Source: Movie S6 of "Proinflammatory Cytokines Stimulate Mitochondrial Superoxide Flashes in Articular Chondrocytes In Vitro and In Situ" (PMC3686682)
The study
The authors image mitochondria in living chondrocytes, in culture and inside intact cartilage, and test what the proinflammatory cytokines IL-1β and TNF-α do to mitochondrial superoxide production.

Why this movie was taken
It is part of the recordings made in situ, in the superficial layer of articular cartilage left on bone isolated from transgenic mice. The mice express mt-cpYFP, a circularly permuted yellow fluorescent protein targeted to mitochondria (green here); the authors use it as a superoxide sensor that brightens at 488 nm excitation when superoxide rises. The caption says the tissue was treated with IL-1β (the study uses 10 ng/ml); the text also cites this movie when describing unstimulated cartilage, and the time after IL-1β addition is not given. Single panel, confocal, one frame per second, 100 frames (about 100 s), field 25 × 25 µm, about 0.05 µm per pixel. No clock or scale bar is printed.

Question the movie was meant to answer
Does the mitochondrial sensor signal change over time in a chondrocyte within cartilage, and if so where, for how long, and with any change in mitochondrial shape?

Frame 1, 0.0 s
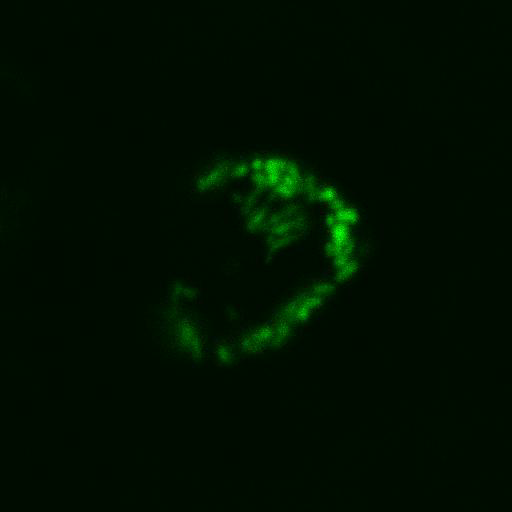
This is a single chondrocyte, about 10 µm across, living in its own matrix in the superficial zone of cartilage. Chondrocytes there sit in avascular, low-oxygen tissue and make most of their ATP by glycolysis. Their mitochondria still respire, and electrons that leak from the respiratory chain onto oxygen form superoxide in the matrix, where mt-cpYFP sits. In other cell types this probe reports brief "flashes" in single mitochondria or small connected groups, typically lasting around ten seconds or more and often accompanied by a transient loss of membrane potential. cpYFP also brightens as matrix pH rises, so a flash may not be superoxide alone. The recording asks whether such events occur in a chondrocyte in its native tissue, with IL-1β, according to the caption, as the possible driver.

At the start, the mitochondria form a broken shell of short rods and grains just inside the cell edge, with a fainter cluster reaching inward from one side. The unlabelled interior is probably mostly nucleus, which would push them outward. Sensor signal is uneven but graded, and no mitochondrion stands far above its neighbours, so no flash is evident. The brighter stretches could reflect crowding, focal depth or a higher resting signal, and only change over time can separate these.

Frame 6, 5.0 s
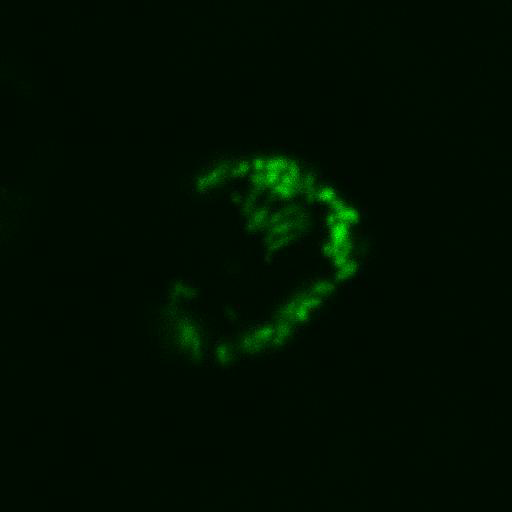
The chondrocyte's mitochondria hold a steady state over these five seconds. No rod or cluster brightens beyond the flicker between neighbouring frames, so the mt-cpYFP sensor reports no flash, meaning no detectable surge of matrix superoxide or pH. The stretch of the peripheral shell that was brightest at the start is still brightest and neither climbs nor decays. A flash usually rises within a few seconds and then fades, so this stretch is more likely bright from crowded, in-focus mitochondria or a higher resting signal, although five seconds is too short to exclude a slow event.

The rods and grains also keep their shapes and places, with no visible swelling, fission or fusion. The matrix around the cell probably helps keep it still, and the cytoskeleton probably restrains the mitochondria, so a later local brightening could be assigned to a particular mitochondrion. Any effect of IL-1β on resting signal cannot be judged without an untreated comparison.

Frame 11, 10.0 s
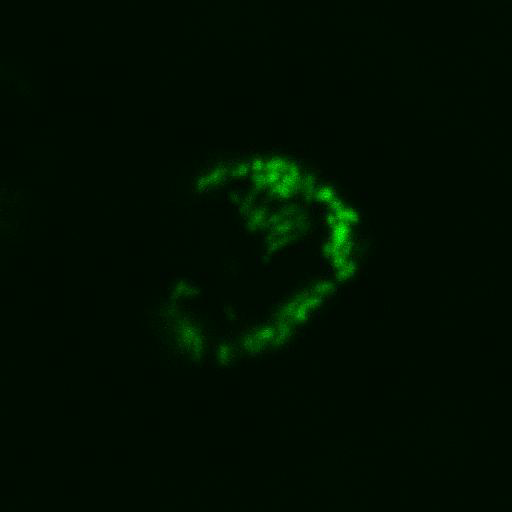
The chondrocyte's mitochondria remain at rest. No rod, grain or cluster shows a rise in mt-cpYFP signal that outlasts frame-to-frame flicker, so the sensor still reports no flash in this optical section. The brightest stretch of the peripheral shell has now held its level for ten seconds without a clear rise or decay. This further weakens the idea that it was caught mid-flash and favours dense, in-focus mitochondria or a steadily higher sensor signal, though a longer event is not excluded.

The fainter inner cluster also stays dim and in place, and the mitochondria show no resolvable swelling, fission or fusion. Superoxide is probably still being made and cleared in balance, because a flat signal means no detectable net change rather than no production. Flashes in other cell types are intermittent, so ten quiet seconds in one cell say little about their frequency or about IL-1β.

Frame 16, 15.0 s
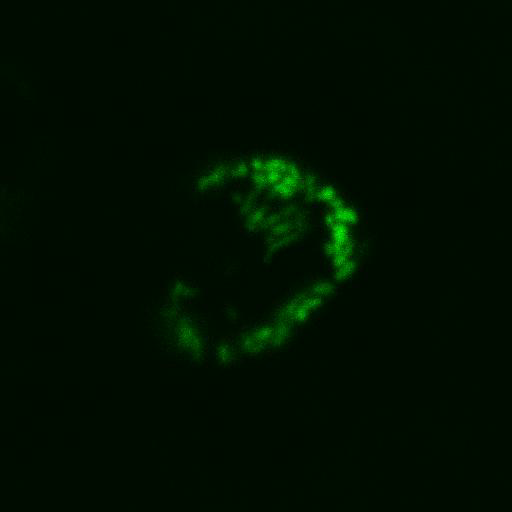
The chondrocyte's mitochondria stay quiet for another five seconds, with no sustained local rise in mt-cpYFP signal and no resolvable change in mitochondrial shape or position. The bright stretch of the peripheral shell has lost roughly a tenth of its signal since the start, most of it in these five seconds, and the whole cell about 5%. A slow fall shared by most of the cell is more likely mild bleaching or a slight focal change than a flash decaying in one place, although the stretch has dropped a little faster than the rest and a slow event there cannot be excluded. It still leads the other mitochondria, which fits dense packing or a high probe content.

The baseline against which a flash would be judged is therefore sinking slightly. Strong pulsed laser light aimed at a mitochondrion can itself provoke a flash in neurons [PMC5484698], but fifteen seconds of ordinary scanning has triggered none visible in this section. Respiratory-chain leak and matrix pH are probably close to steady, although changes too small for the probe, or outside the focal plane, would be missed.

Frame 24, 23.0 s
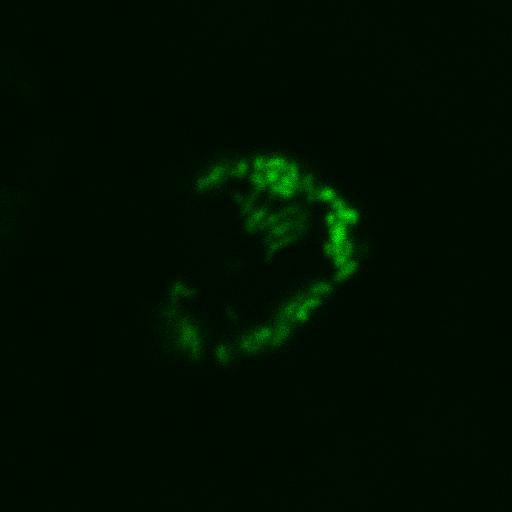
The chondrocyte's mitochondria show no flash over another eight seconds, in that no rod or grain rises in mt-cpYFP signal and then recovers. The brightest peripheral stretch is still the brightest, but it has kept fading and by 23 seconds has lost about 16% of its starting signal, against about 6% for the cell as a whole. Bleaching acts fastest where excitation is strongest and in focus, and mitochondria may be sinking slightly out of the plane there, so either could explain the excess. A flash already under way at the start would also decay, but would usually be gone sooner than this.

The thin rods of the inner cluster keep their spacing and orientation, with no resolvable swelling, fragmentation or joining. On this timescale the organelles are probably held in place, with superoxide production and removal, and matrix pH, near balance. If IL-1β is acting here, it is causing no visible flash or rapid remodelling in this section; a raised but steady superoxide level would look the same.

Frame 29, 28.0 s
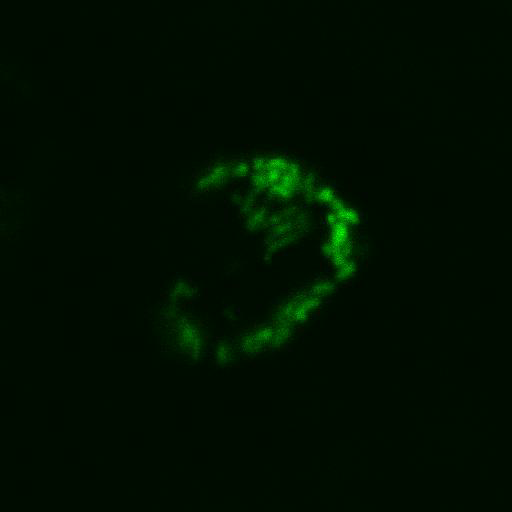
The mitochondria in the brightest stretch of the peripheral shell now recover much of the signal they had lost. Their mt-cpYFP signal stops falling at about 23 seconds and by 28 seconds is roughly 10% higher, while the rest of the cell stays nearly level. A small rise in matrix superoxide or pH in one mitochondrion of this dense group could do this. It is well below the rise of half or more that clear flashes reach in the cultured chondrocytes of the same study, however, and a mitochondrion shifting slightly into the plane would look alike in so crowded a place. Whether it falls again will matter.

No other rod, grain or cluster rises above its neighbours, the inner cluster stays dim, and no swelling, fission or fusion can be resolved. In those mitochondria superoxide formed by electron leak is probably being removed by manganese superoxide dismutase about as fast as it appears, though this probe cannot show that directly.

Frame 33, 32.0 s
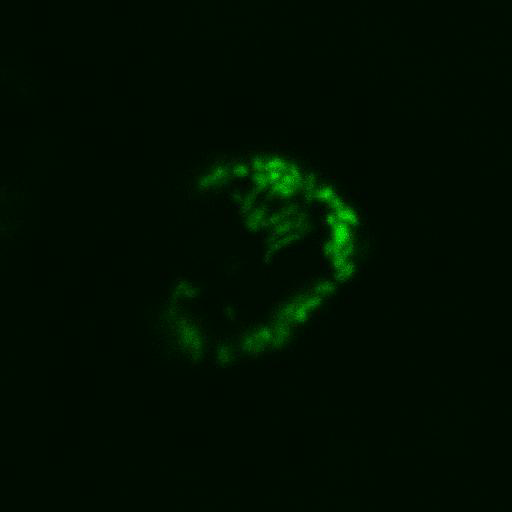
The mitochondria in the brightest peripheral stretch complete their small rise. Their mt-cpYFP signal is back near its starting level from 29 to 32 seconds, about 15% above its low at 23 seconds, with the gain centred on one short, broad body. This could be a weak flash diluted by the signal of crowded neighbours. The body's edge also shifts slightly as it brightens, so a small movement within the dense group, or into focus, is an equally good explanation and the event stays unassigned.

The inner rods hold their arrangement and look slightly crisper, with no resolvable swelling, fission or fusion. A few peripheral mitochondria on the far side from this stretch look dimmer, and the whole cell loses a few percent after about 30 seconds. A slight shift in focus would explain those differences better than a local change in superoxide or pH, because no rise came before the dimming.

Elsewhere, respiratory-chain leak and superoxide removal probably remain near balance.

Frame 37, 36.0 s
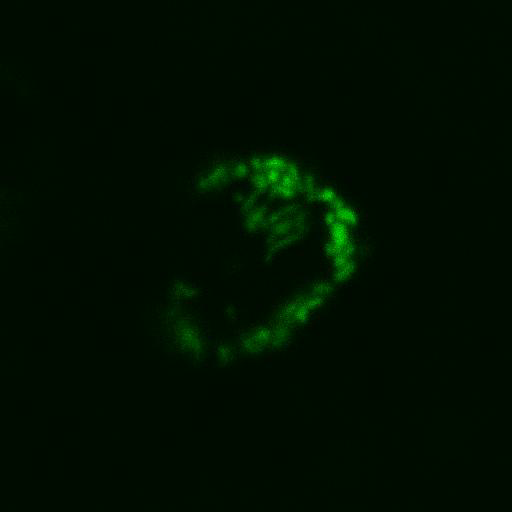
The brightest peripheral stretch now gives up its small rise. Its mt-cpYFP signal falls by about 15% between 32 and 36 seconds, back to roughly the level it had at 23 seconds, although it still leads the other mitochondria. A weak flash that recovers would do this, but most of the cell also dims by about 4% over the same seconds. A slight change in focal depth therefore probably contributes, and a mitochondrion moving out of the plane could account for the rest.

The packed group beside the inner cluster loses about the same few percent as the cell as a whole. The mitochondria on the side away from the brightest stretch remain faint and blurred, as expected if they lie near the edge of the focal plane. The thin inner rods look slightly rearranged at 36 seconds, but the change is within flicker and cannot be read as fusion or bending.

No other mitochondrion shows a rise and recovery. Any effect of IL-1β on resting superoxide or pH is still untested here.

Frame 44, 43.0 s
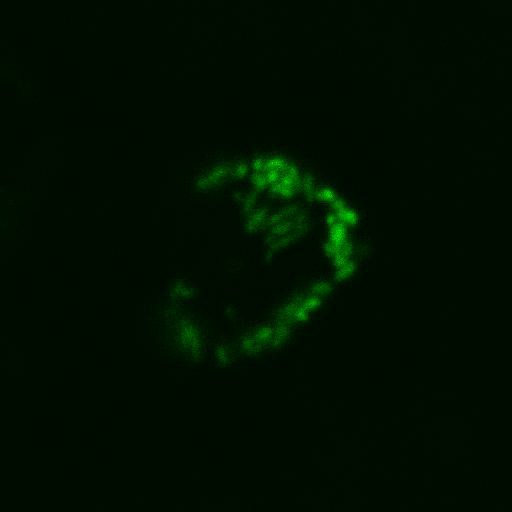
The chondrocyte's mitochondria are at rest through 43 seconds. No rod, grain or cluster shows a sustained rise in mt-cpYFP signal, so the sensor reports no flash in this section over these seconds. The bright peripheral stretch sinks a little further and then levels off at about three quarters of its starting signal by 40 seconds, still the brightest part of the cell, so whatever raised it around 30 seconds is over.

The faint mitochondria on the far side hold about the same level as at 36 seconds, and the whole cell has also stopped dimming, at about 12% below the start. A fall that stops like this fits a small change of focus on top of mild bleaching. The inner rods keep their parallel arrangement, so their slight rearrangement at 36 seconds was not the start of fusion or bending.

Superoxide production and removal, and matrix pH, are probably near balance in these mitochondria, at a level this recording cannot compare with untreated tissue.

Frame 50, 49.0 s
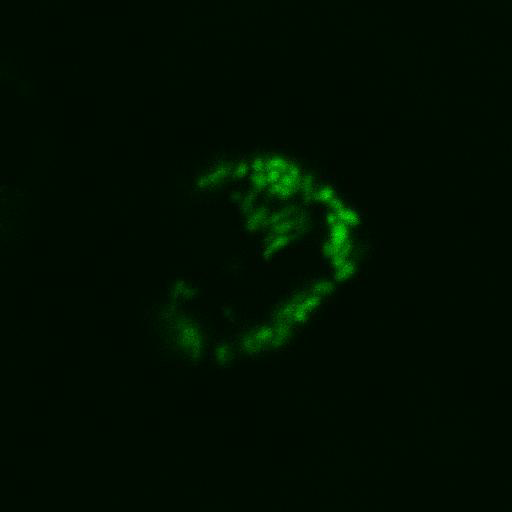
One mitochondrion has probably begun a flash, the clearest candidate so far in this chondrocyte. The innermost rod of the inner cluster was dim through 44 seconds, begins to brighten in mt-cpYFP signal at 45 to 46 seconds, and by 49 seconds is more than twice as bright as before. The rod next to it gains less than a fifth and the peripheral shell stays nearly level, so a change affecting the whole cell, such as a shift in laser power or a general IL-1β response, would not explain it.

The rise over a few seconds, confined almost entirely to one organelle, fits a burst of matrix superoxide, perhaps from a brief surge in respiratory-chain electron leak, with a rise in matrix pH as an alternative or contributor. The rod keeps its place and orientation; it looks slightly fuller, but a brighter signal alone could cause that, so swelling is not established. It could also have tilted into focus. A return to baseline while the rod stays in place would favour a flash. Whether IL-1β triggered it cannot be told from one event.

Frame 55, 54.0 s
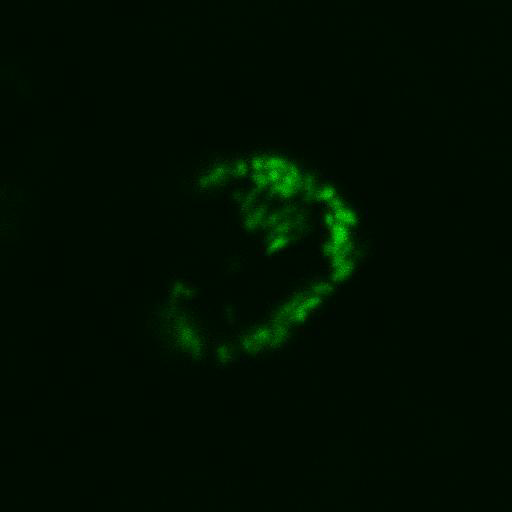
The innermost rod keeps gaining mt-cpYFP signal until about 52 seconds and then levels off at nearly three times its resting level, so the candidate flash is at its peak about eight seconds after it began. The peripheral shell stays nearly level and the adjacent rod rises only slightly, so the matrix change remains largely confined to this mitochondrion, presumably because its inner membrane encloses its own pool of superoxide and protons. Continued electron leak outpacing dismutation, a sustained rise in matrix pH, or both could keep the sensor bright.

The rod is also shortening. Its end toward the cell interior has drawn back by roughly 0.3 µm since about 48 seconds, and the place it left has darkened while the rest of the rod brightened, so the brightness change alone cannot produce this. In neurons, redox transients in single mitochondria go along with shortening and re-elongation of the organelle [PMC4802380]. A tilt of the rod could still shorten its outline. No decay is visible yet, so the return to baseline that would best support a flash is still missing.

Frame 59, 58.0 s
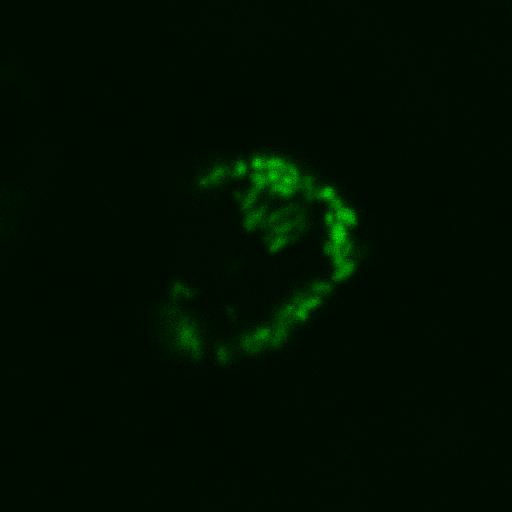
As the first flash subsides, a second mitochondrion in the same cluster brightens. The innermost rod is near its peak through 56 seconds, then loses mt-cpYFP signal quickly, and by 58 seconds is down to about twice its resting level. Meanwhile an oblique rod running from the packed group into the inner cluster, about 2 µm away, rises between 55 and 58 seconds to about one and a half times its earlier signal without moving sideways. Grains at its outer end, within the packed group, brighten at about the same time, one of them starting a second or two earlier. This looks like another flash, smaller than the first, perhaps in a connected body, although a local change in depth could lift several neighbours together.

In the first rod, the burst of electron leak has probably ended and manganese superoxide dismutase is clearing what remains, or matrix pH is falling back; the probe cannot separate these. That rod is now at its most compact, its inner end drawn back about 0.4 µm. The close timing could mean the two organelles influence each other, or be chance.

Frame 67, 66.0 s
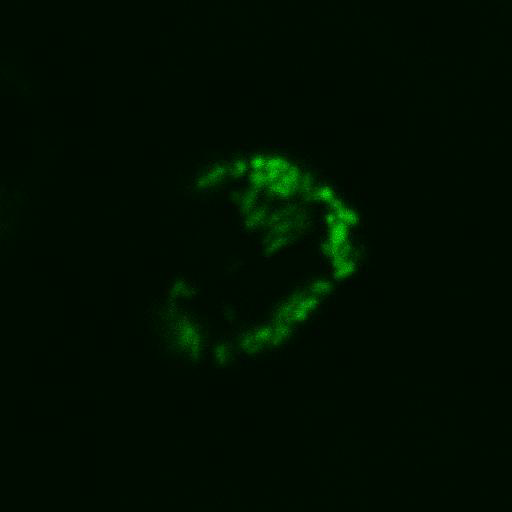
The first mitochondrion's flash fades into a slow tail while the second rod stays bright. The innermost rod's mt-cpYFP signal drops from about twice to about a third above its resting level by 66 seconds, and from about 62 seconds it is no brighter than the other inner rods. Its signal was above half-maximum for about eleven seconds, from 47 to 58 seconds. This decay, with the rod still in place, makes a flash the best reading, and probably reflects superoxide removal and proton balance catching up again.

The oblique rod holds about one and a half times its earlier signal through 66 seconds, and the grains at its outer end are as high or higher. A rise lasting about ten seconds is well beyond flicker, so a second flash is probable there, with focal change the main alternative. The peripheral shell elsewhere stays nearly level.

The first rod stays compact until about 65 seconds and only begins to lengthen at 66 seconds, so its shape recovers later than its signal. Whether IL-1β prompted either event remains open.

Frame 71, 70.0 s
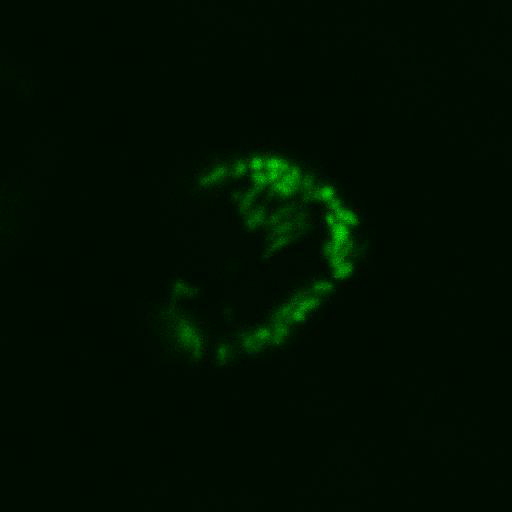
The mitochondrion that flashed first re-extends. Its inner end grows back toward the cell interior by about 0.2 µm between 65 and 70 seconds, restoring the thin, tapered form, while its mt-cpYFP signal stays low, about 30% above the pre-flash level and no brighter than its neighbours. Shortening during the flash and lengthening afterwards make a reversible shape change more likely, perhaps through ion and water movement across the inner membrane, though a tilt out and back could still account for it. The recovery of signal and shape argues against lasting damage.

The oblique rod is now fading too, from about one and a half times its earlier signal at 66 seconds to about one and a fifth at 70, so it follows the rise-and-decay course of a flash, with about fourteen seconds above half-maximum. The grains at its outer end have not faded with it. Either they are separate mitochondria with a longer event, or they have shifted slightly into focus. No other part of the shell shows a clear local rise.

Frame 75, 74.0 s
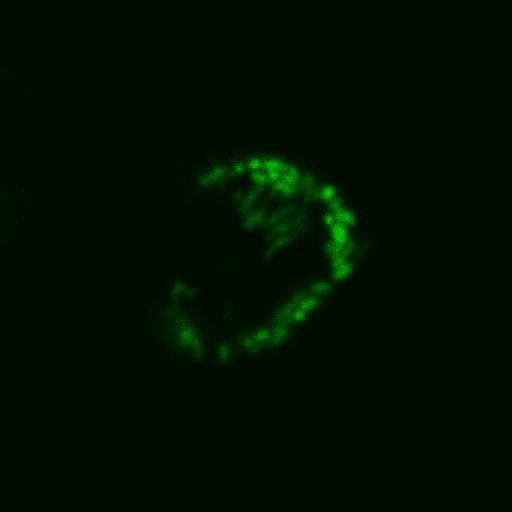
The two rods that flashed are settling while the grains near the second stay bright. By 74 seconds the oblique rod has come back to about a tenth above its earlier mt-cpYFP signal, which completes a probable second flash. The innermost rod stays dim, at about a fifth above its pre-flash level, and keeps its thin, tapered form toward the cell interior. The grains in the packed group at the oblique rod's outer end are still about one and a half times as bright as before 54 seconds. A typical flash would have decayed by now, so a longer event or a lasting change of depth is more likely there.

Neither rod shows rebound, swelling or fragmentation. Their matrices therefore probably settled back to a balance of superoxide production and removal, and of proton movement, rather than moving into repeated bursts or collapse. A steady sensor signal does not prove that membrane potential is normal, because that was not measured. The rest of the shell keeps its order of brightness and arrangement.

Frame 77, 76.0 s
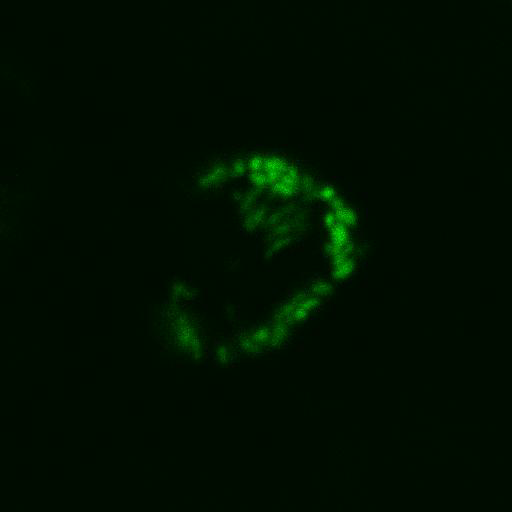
The chondrocyte's mitochondria change little over these two seconds, and no new rod rises in mt-cpYFP signal beyond flicker. The rod that flashed first stays as dim, thin and tapered as its inner neighbours, and the oblique rod is close to its earlier level, so matrix superoxide and pH are probably back in balance in both. The packed group next to the inner cluster gains about 6%, shared by several grains. A slight focal change explains a shared gain better than a flash, which would single out one mitochondrion or a connected set. The grains that brightened with the oblique rod are part of this group and remain raised, and a change in depth could hold them up too.

So far, this section has shown one clear flash and one smaller, probable one among many visible mitochondria. Such bursts are therefore infrequent here, though two events cannot give a rate or show whether IL-1β raises it.

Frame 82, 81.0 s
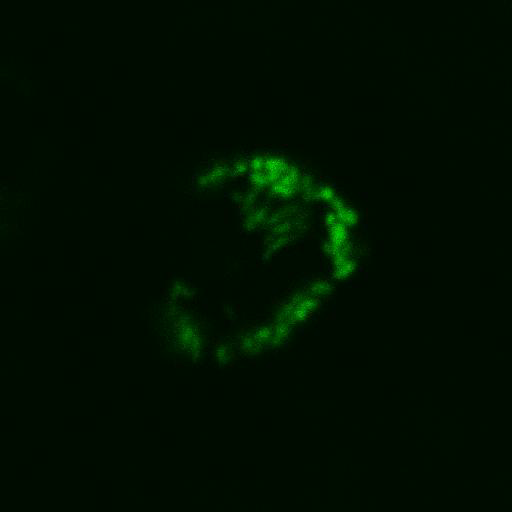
The chondrocyte's flashed mitochondria stay at rest through 81 seconds, and the innermost rod continues to extend. Its tip reaches slightly further into the cell interior, about where it lay before the flash or a little beyond, and its mt-cpYFP signal stays low. It shows no return of the compact form, which fits a shape change tied to the flash, though tilt is still possible. The oblique rod is back at its earlier level.

The grains at the oblique rod's outer end, bright since about 55 seconds, begin to fade after 77 seconds. A small body at the inner edge of the packed group meanwhile brightens gradually over about six seconds, but only to the level it had early in the recording. Neighbouring grains gaining and losing signal together suggests that the packed group is shifting slightly in depth, rather than a flash in each. Superoxide production and removal, and matrix pH, are probably steady in the rods on either side.

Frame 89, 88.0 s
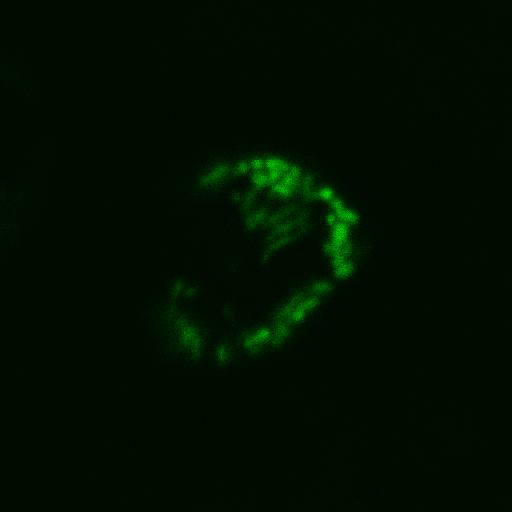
A third mitochondrion may be starting a flash, although so far the evidence rests mostly on the last frame. In the peripheral shell, well away from the rods that flashed earlier, two adjoining grains stay modest in mt-cpYFP signal through 86 seconds. The pair is about 15% brighter at 87 seconds and 40% brighter by 88 seconds, when both stand out as one continuous short rod. The next mitochondria along the shell stay nearly level, so a cell-wide cause is unlikely.

A local burst of matrix superoxide, a rise in matrix pH, or both could explain this. The dim gap between the grains fills as they brighten, which suggests that they belong to one mitochondrion or a connected pair. Blur from a brighter signal could fill the gap without fusion, and a small focal change could mimic it. A sustained rise followed by decay would settle this.

The innermost rod stays dim, thin and tapered, its tip now about 0.2 µm beyond its resting position before the flash, so it is not repeating its event. The grains in the packed group continue to fade.

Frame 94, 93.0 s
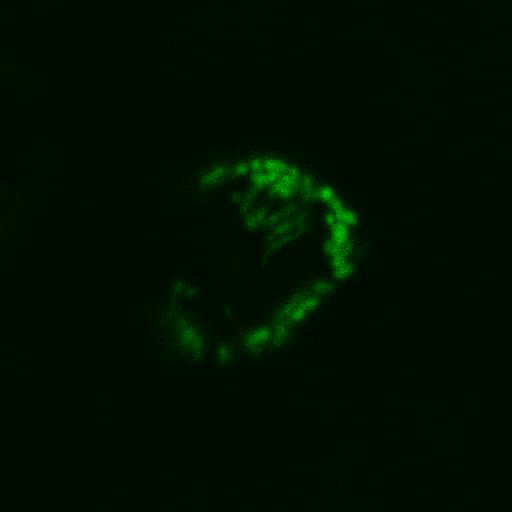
The third flash candidate peaks and begins to decline. The two adjoining grains in the peripheral shell reach about one and a half times their earlier mt-cpYFP signal at 89 to 91 seconds as one short body, then fall to about 1.4 times by 93 seconds. Neighbouring mitochondria lose a few percent over the same seconds, so only part of the fall is their own. A rise over two to three seconds and the start of decay fit a flash, with superoxide removal or proton balance starting to catch up in this matrix.

The body is also more compact. Its outer end has drawn in by about 0.2 µm and the former gap between the grains is filled. The mitochondrion that flashed first drew in similarly, so ion and water movement across the inner membrane could be involved in both, although a small tilt could mimic this.

The innermost rod fades from about 88 seconds, and by 93 seconds its extended tip is barely visible. The whole cell dims by about 5% over these seconds, so the thin rod is probably slipping out of the focal plane rather than undergoing a fall in superoxide or pH.

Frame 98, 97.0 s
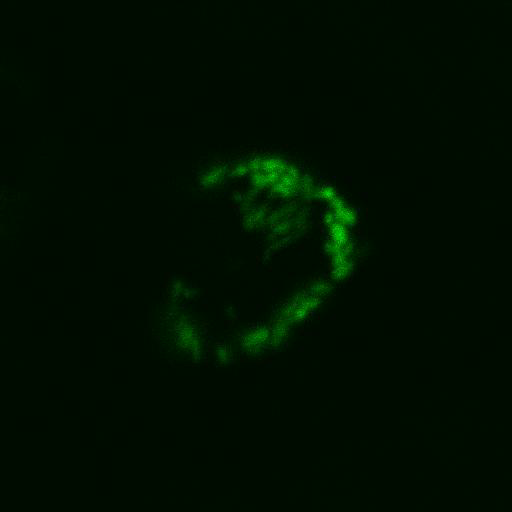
The third mitochondrion has come part of the way down and now holds there. Its mt-cpYFP signal falls to about 1.3 times the earlier level by 94 seconds and stays there through 97 seconds, about nine seconds after it first stood out. The next mitochondria along the shell are 5 to 15% dimmer than before, so relative to them the body is still clearly raised. A slow tail like that of the first flash would look like this, with superoxide or matrix pH still somewhat above rest. Part of the extra brightness may instead come from the same probe packed into a shorter body.

The body remains a single short oval, and its outline does not round further or separate back into two grains.

The innermost rod continues to fade, to about two thirds of its level before the flash. Several other mitochondria are also dimmer, so a small change of focal depth is the likeliest reason. With only a few seconds of recording left, the third event may not be seen to recover.

